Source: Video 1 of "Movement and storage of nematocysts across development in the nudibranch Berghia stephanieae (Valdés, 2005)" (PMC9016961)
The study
This sea slug eats the anemone Exaiptasia diaphana and keeps its stinging organelles (nematocysts). In adults they are stored in the cnidosac, a sac at the tip of each finger-like projection of the back (ceras), connected to the digestive gland by a short channel. The authors use histology, confocal and electron microscopy and live imaging to study when and where nematocysts are taken up.

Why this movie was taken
It belongs to the live imaging of juveniles given anemone tentacle fragments. The animal is untreated, unstained and not relaxed; once feeding began it was pressed gently under a coverslip so that the digestive gland and cnidosacs could be seen. Transmitted light, 20X objective, colour camera, single view with black bars above and below. There are no fluorescent markers; the anemone's symbiotic dinoflagellates are naturally brown and make the food visible. Frame interval and scale are not stated, and no clock is printed.

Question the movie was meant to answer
What do the digestive gland, its branches (diverticula) and the food inside them do in a living juvenile, and how do the cnidosacs behave meanwhile?

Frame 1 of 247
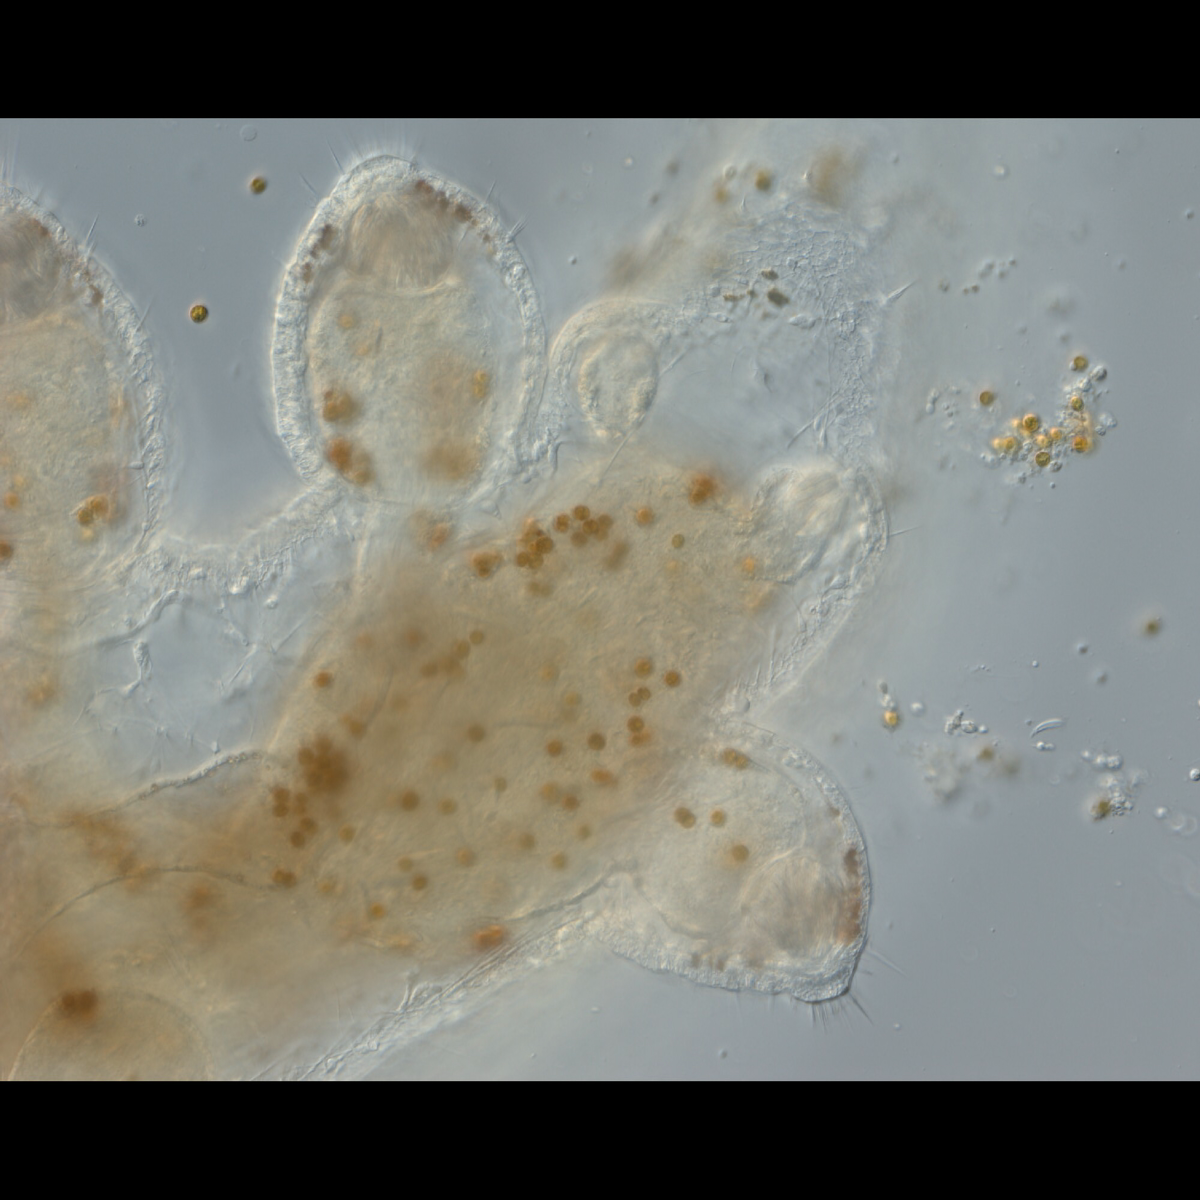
A juvenile *Berghia* is digesting anemone tissue in a digestive gland that branches into the cerata, the finger-like projections along its back. The broad central gland is loaded with round brown dinoflagellates, some single and some clumped, which came in with the tentacle and now serve as natural tracers; a few have also reached the diverticula inside the cerata. In each larger ceras the diverticulum ends below a cnidosac at the tip, whose fine, streaky contents are probably packed, elongated nematocysts. The faint boundary between the two is where the connecting channel should lie, though no opening is resolved here. A much smaller ceras holds only a short, pale, nearly food-free pouch, probably an earlier stage of outgrowth.

The epidermis encloses all this, bearing stiff ciliary tufts that are probably sensory. Between it and the gland lies clear, fluid-filled body cavity crossed by thin strands, probably muscle or connective fibres that could pull on the gut.

In other work, nematocysts escape digestion and are engulfed by cnidosac cells. The movie can test whether gut-wall contraction, cilia or whole-body movement carries food toward those sacs. For now the gland is full and the cerata are extended; one frame cannot show flow, and gentle compression may itself displace contents.

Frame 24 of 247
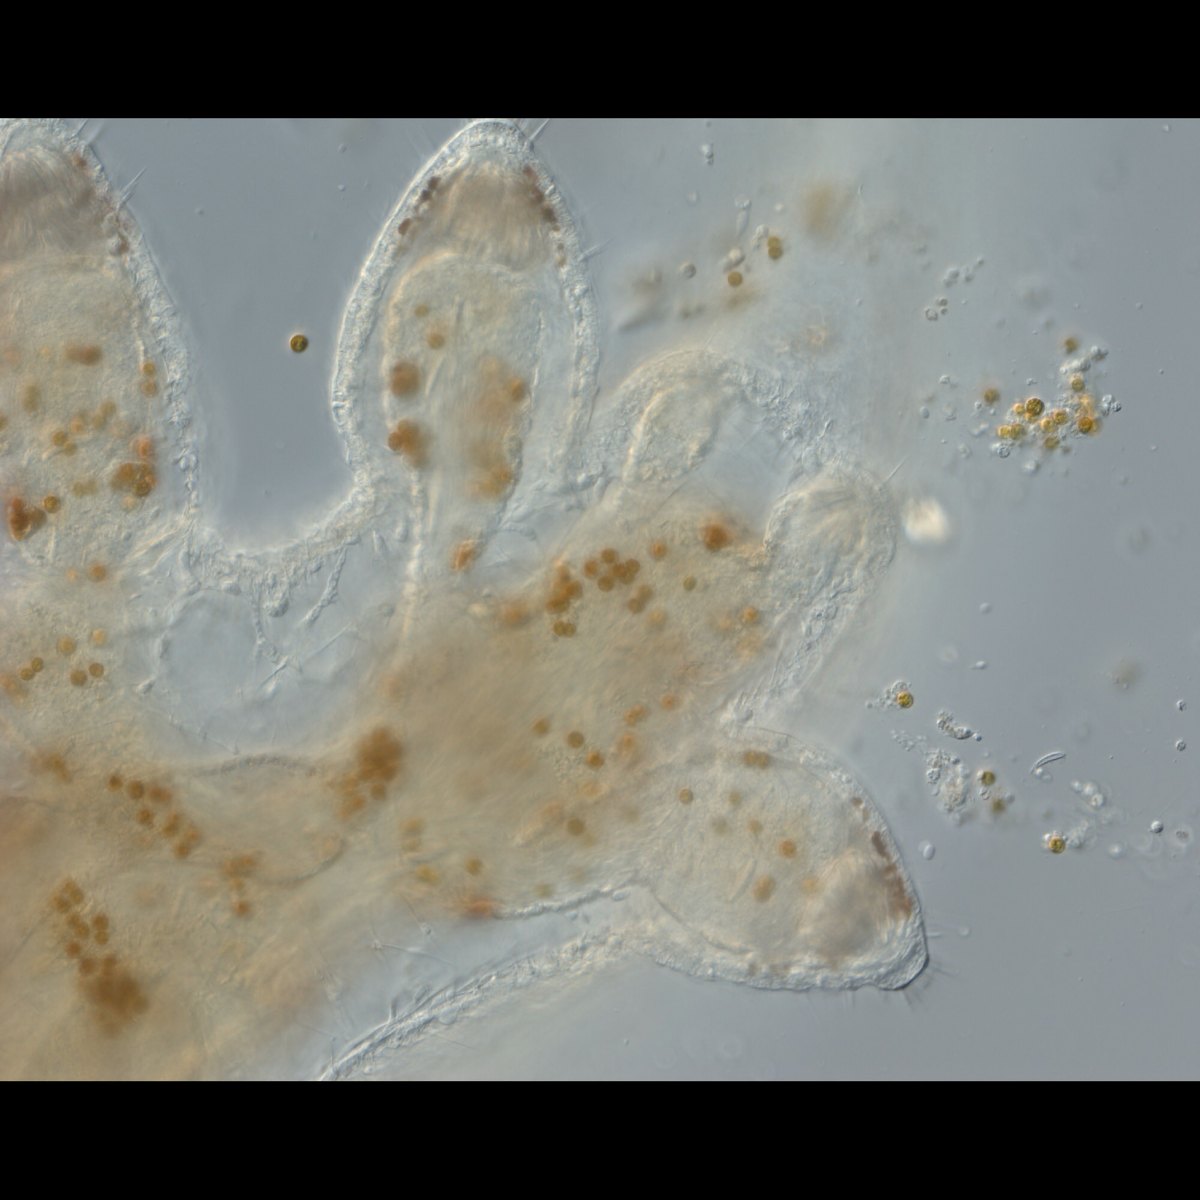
The juvenile is shuttling food among connected parts of its digestive gland, which now looks actively contractile. The diverticulum in the ceras at the edge of the field narrows away from the epidermis, partly refills, narrows again, and then within about two frames swells and fills with many loose dinoflagellates, some smeared lengthwise as they rush in. In the neighbouring ceras, dinoflagellates appear in the neck linking its diverticulum to the central gland, then a group lies just above it. That diverticulum later narrows, leaving clear space around it, while the small food-free pouch also shrinks. The branches therefore do not all squeeze together, which suggests local wall muscle pumping food back and forth, though body movement under the coverslip may contribute.

The central gland ends narrower and with fewer visible dinoflagellates beneath the small cerata, while more appear in the part leading out of the field, so its contents are probably being pushed inward. Clumps along the ceras wall barely move relative to it, so they are probably held in or against the epithelium. The cnidosacs keep their streaky contents as the cerata lengthen; no transfer into them is visible, although one dinoflagellate ends lying in the lowest diverticulum right against its cnidosac.

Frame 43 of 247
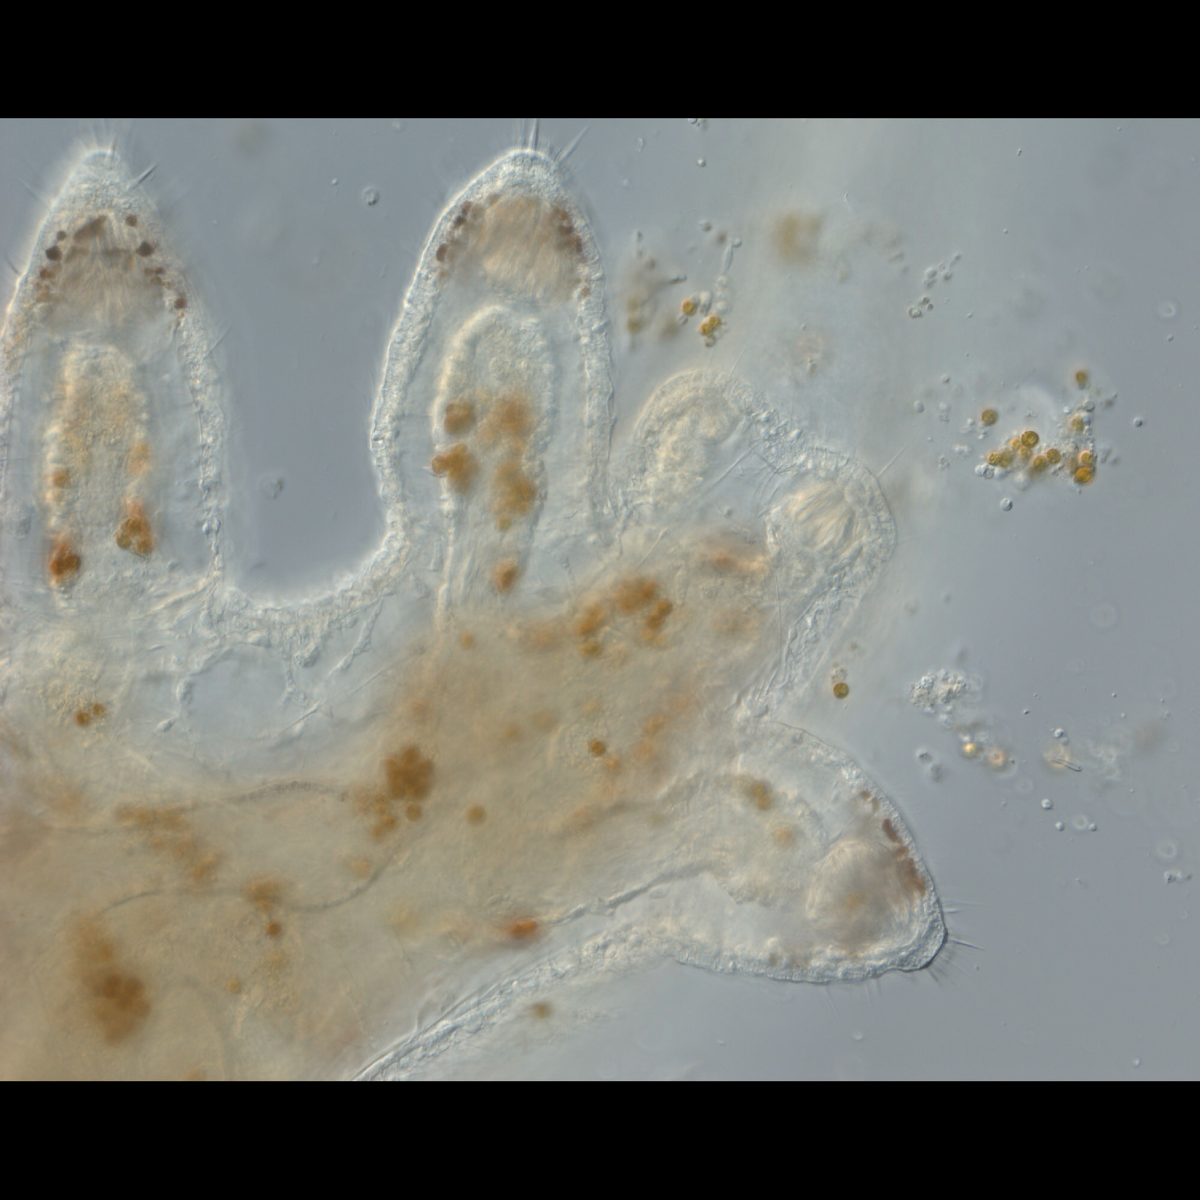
The digestive gland completes two emptying strokes with a refill between them, which strengthens the case for muscle in the gut wall. The diverticula shrink inside cerata whose epidermal outlines barely change, so body-cavity fluid must move in around them. The edge ceras empties after its neighbour and loses nearly all its loose dinoflagellates in about two frames. The central gland narrows first at its outer end, beneath the small cerata, and roughly eight frames later at the waist and inner part, which had just bulged, so this stroke probably sweeps inward like peristalsis. The diverticula swell, then shrink together while the outer chamber stays broad; their timing is sometimes staggered, sometimes shared. Clumps at the edge ceras's base stay put through both strokes, consistent with cells having engulfed them.

A dinoflagellate apparently enters a cnidosac. It lies at the entrance of the lowest ceras's sac, and as the diverticulum pulls away it shifts inside the sac outline, where it stays among the packed streaks with clear body cavity between sac and gut. Overlap in depth cannot be fully excluded, but the channel seems open enough for a whole cell. The sacs otherwise hold their shape without pumping in step, and no nematocyst passage is resolved.

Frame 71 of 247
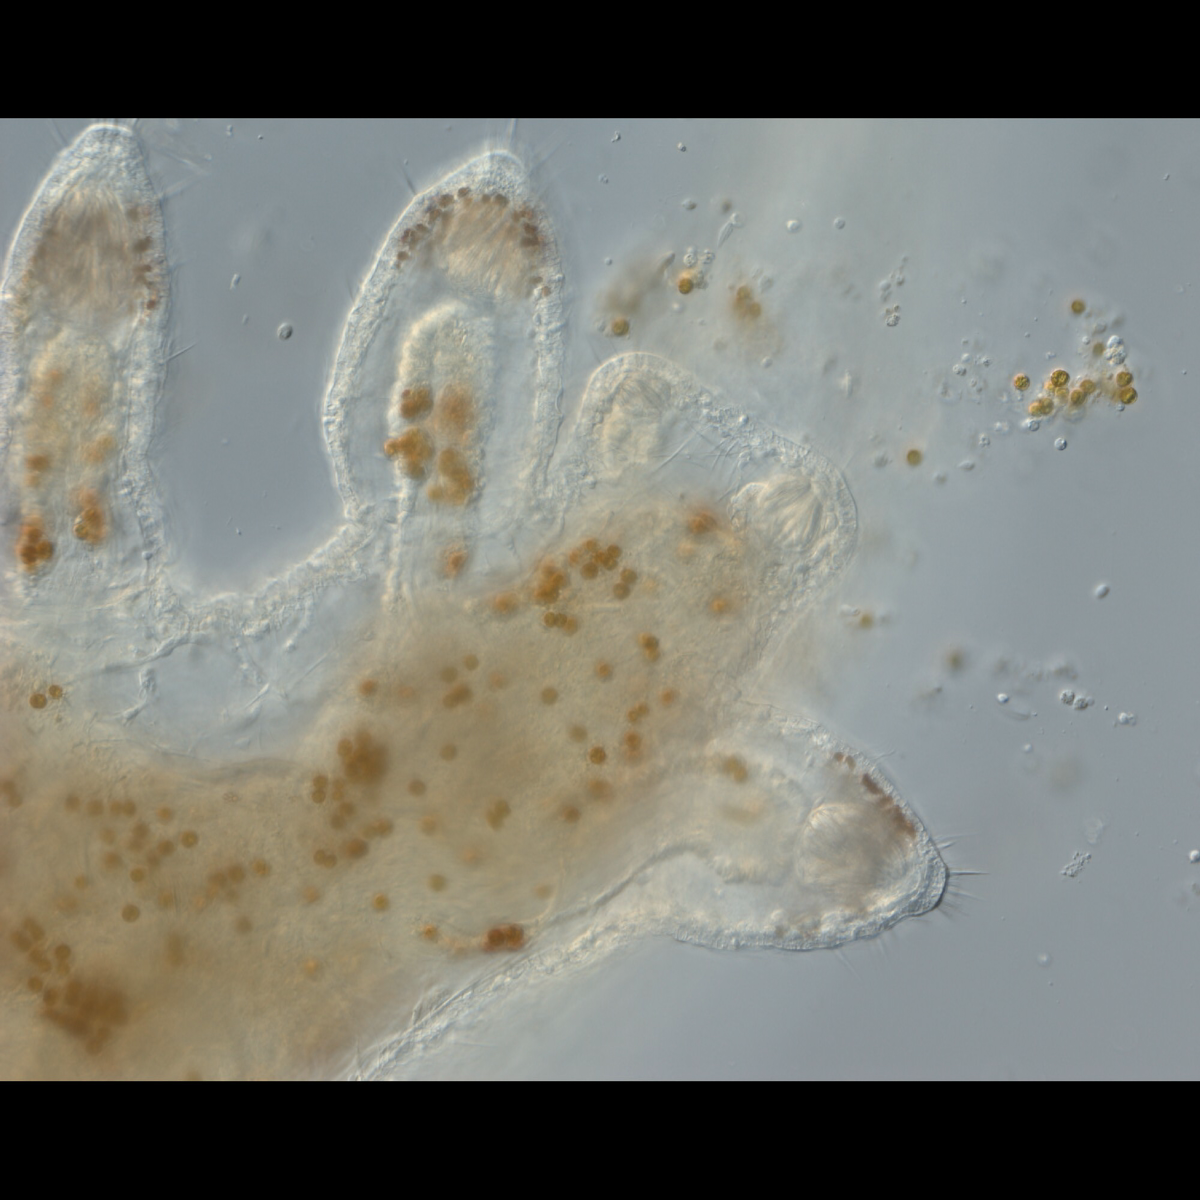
The digestive gland runs another exchange cycle, with clearly unequal timing between branches. The ceras diverticula first swell as the outer central chamber narrows; that constriction again reaches the waist and inner gland a few frames later. The chamber then refills quickly with many loose dinoflagellates while the edge diverticulum shrinks, yet its neighbour stays distended much longer before collapsing. By the end that diverticulum and the lowest ceras's are both narrow, and the main gland is broad and crowded, mostly with cells that must have come from elsewhere in the gland.

The dinoflagellate inside the lowest cnidosac stays there for most of the interval, then slips back to its base and is gone just as this diverticulum pulls away. Material can therefore probably pass both ways through this channel and is not necessarily kept. In the neighbouring diverticulum a stiff rod, probably a nematocyst, rests just below the cnidosac and is then washed down the branch as it empties, without entering.

Wall clumps spread as the wall stretches and regroup as it narrows, further evidence that they sit in the epithelium. A fan of fine streaks now caps the pouch in the smallest ceras, and a bundle fills the rounded sac beside it; both may be young cnidosacs already holding nematocysts.

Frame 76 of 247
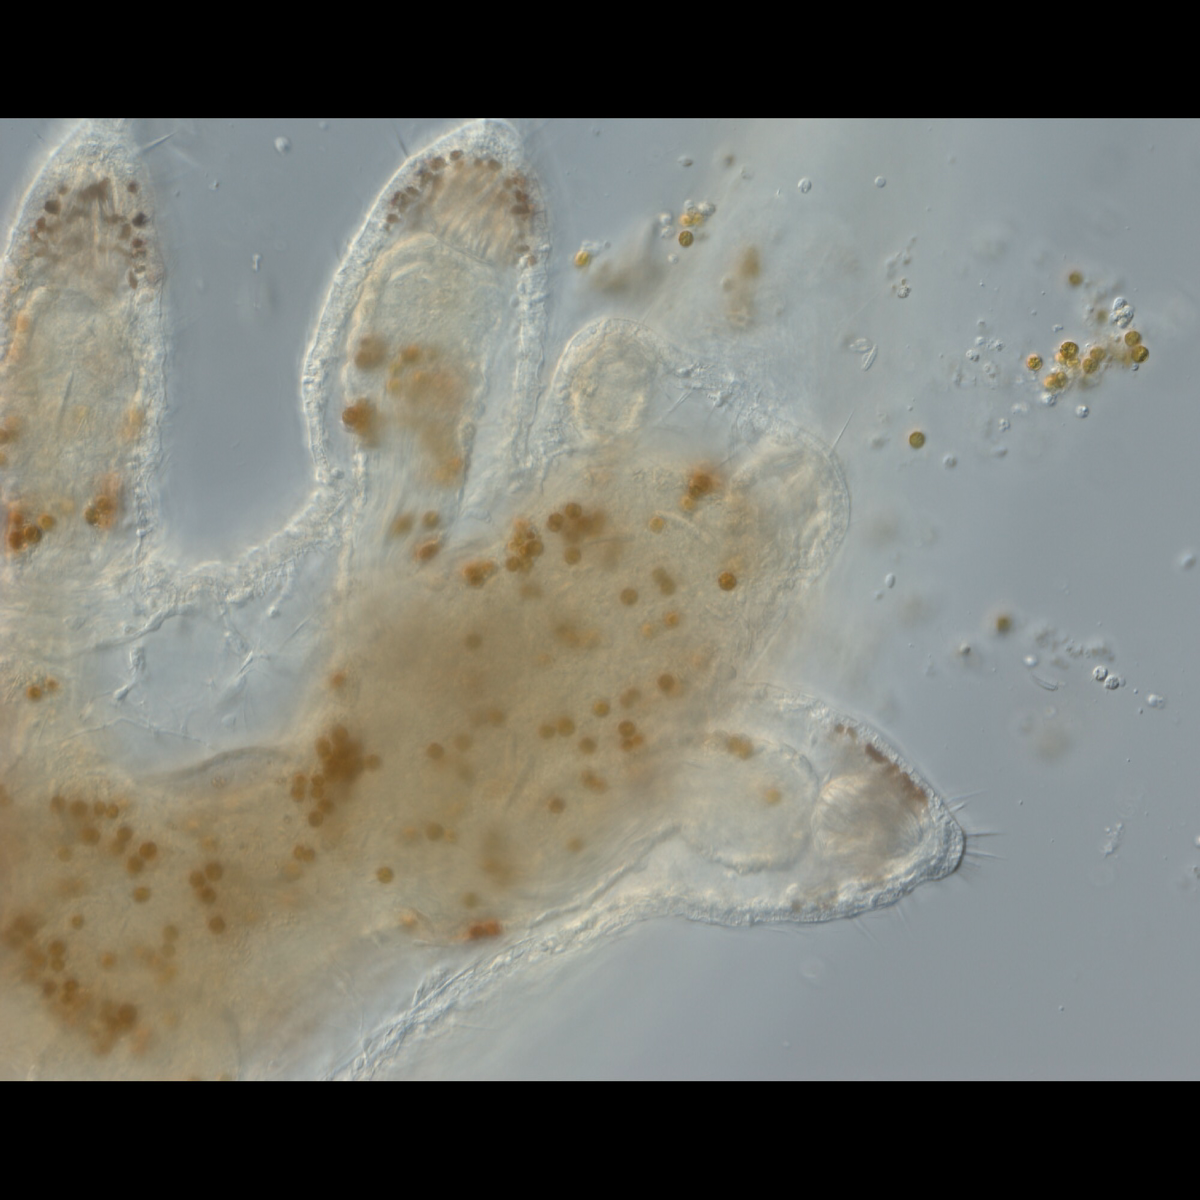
The ceras diverticula refill almost together, and quickly: the neighbouring and lowest ones go from narrow tubes to distended sacs reaching their cnidosacs in the first two or so frames, and the edge diverticulum widens with them. The central gland stays broad and crowded, so this is not a simple swap of its visible volume. Probably muscle in the diverticular walls relaxes while pressure from gland outside the field, or out of focus, pushes contents in.

Mostly pale fluid or fine debris enters. A few loose dinoflagellates appear in the neighbouring diverticulum, and two more reach its neck late, after the main swelling. By the end a short rod, probably a nematocyst, lies at the distal end of this lumen just below the cnidosac, so the stroke can bring such cargo to the sac's doorstep. Its large wall clumps spread apart with the wall, as before. The ceras keeps its width, so body-cavity fluid is displaced from around the gut.

By the end, the neighbouring and lowest diverticula have begun to pull back, with some clear space returning beside them. The cnidosacs keep their packed contents despite this contact; no nematocyst transfer is resolved.

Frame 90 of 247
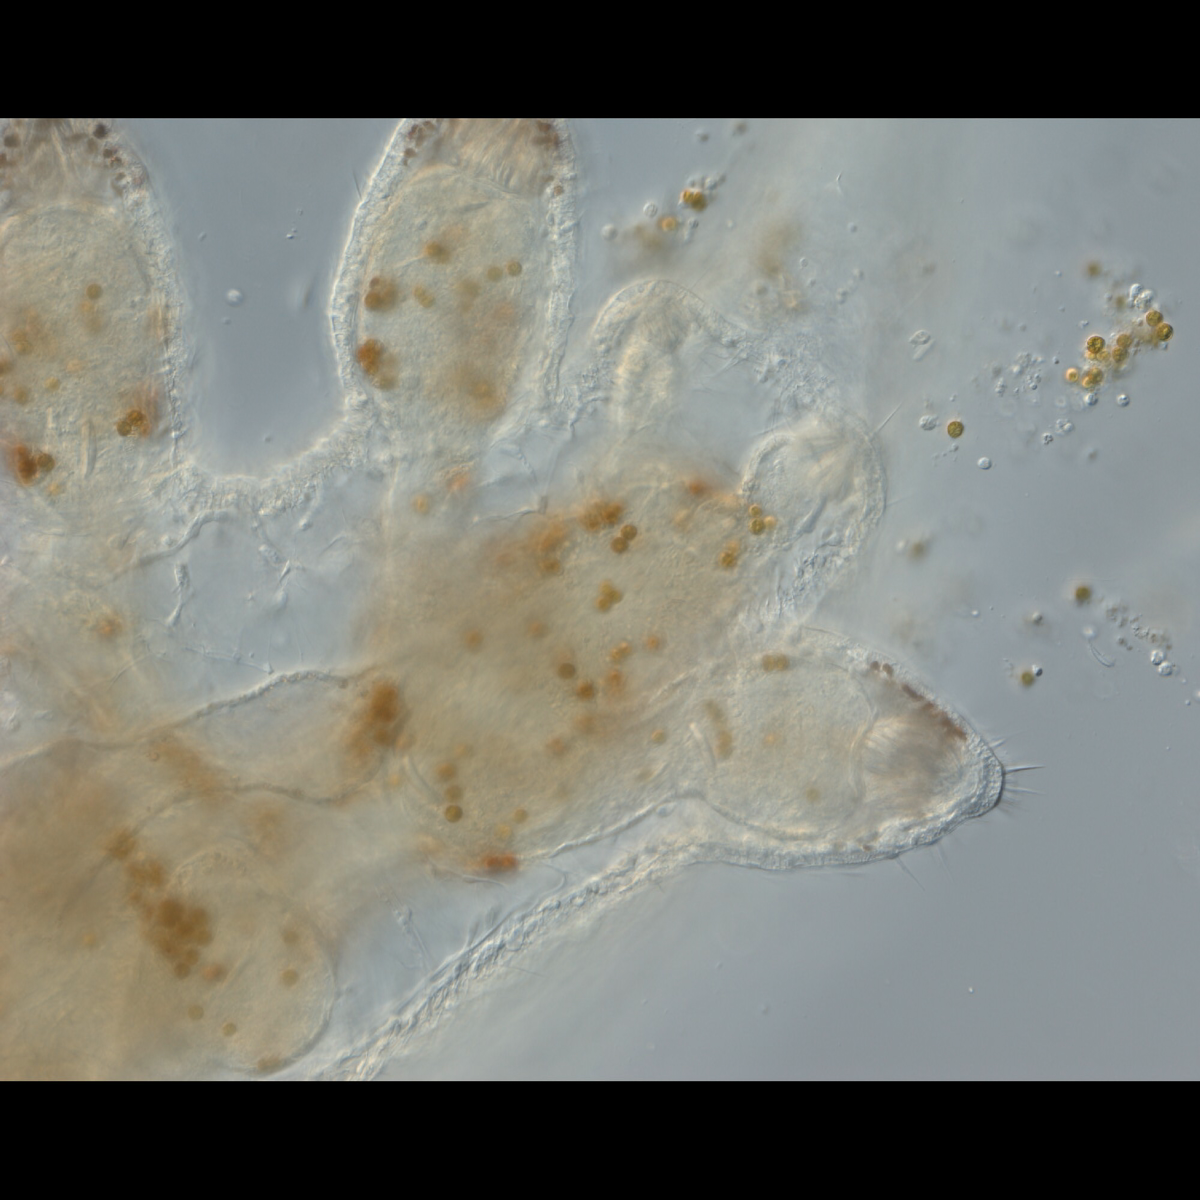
The central gland makes a strong emptying stroke while the ceras diverticula fill. At first it stays broad and crowded, and the neighbouring and lowest diverticula are still fairly narrow. The lowest then widens, and late in the interval the central gland contracts quickly: its walls pull inward, a waist separates the chamber beneath the small cerata from a rounded lobe further in, and clear body cavity opens alongside. The neighbouring diverticulum ends distended up to its cnidosac, its dinoflagellates dispersed, and the edge one gains scattered cells. Wall muscle probably squeezes the contents both into the cerata and into the inner lobe, although some tilting may contribute.

The smallest ceras's pouch does the opposite, narrowing into a slender tube as the larger branches swell, so it does not simply follow shared pressure. Its cap of fine streaks keeps its place above the narrowing tube, as a small cnidosac would.

Thin rods now stand out in the edge diverticulum, a few dinoflagellate diameters long. They could be undigested nematocysts, the cargo bound for cnidosacs, but none is seen entering one. The visible cnidosacs stay packed and do not pump.

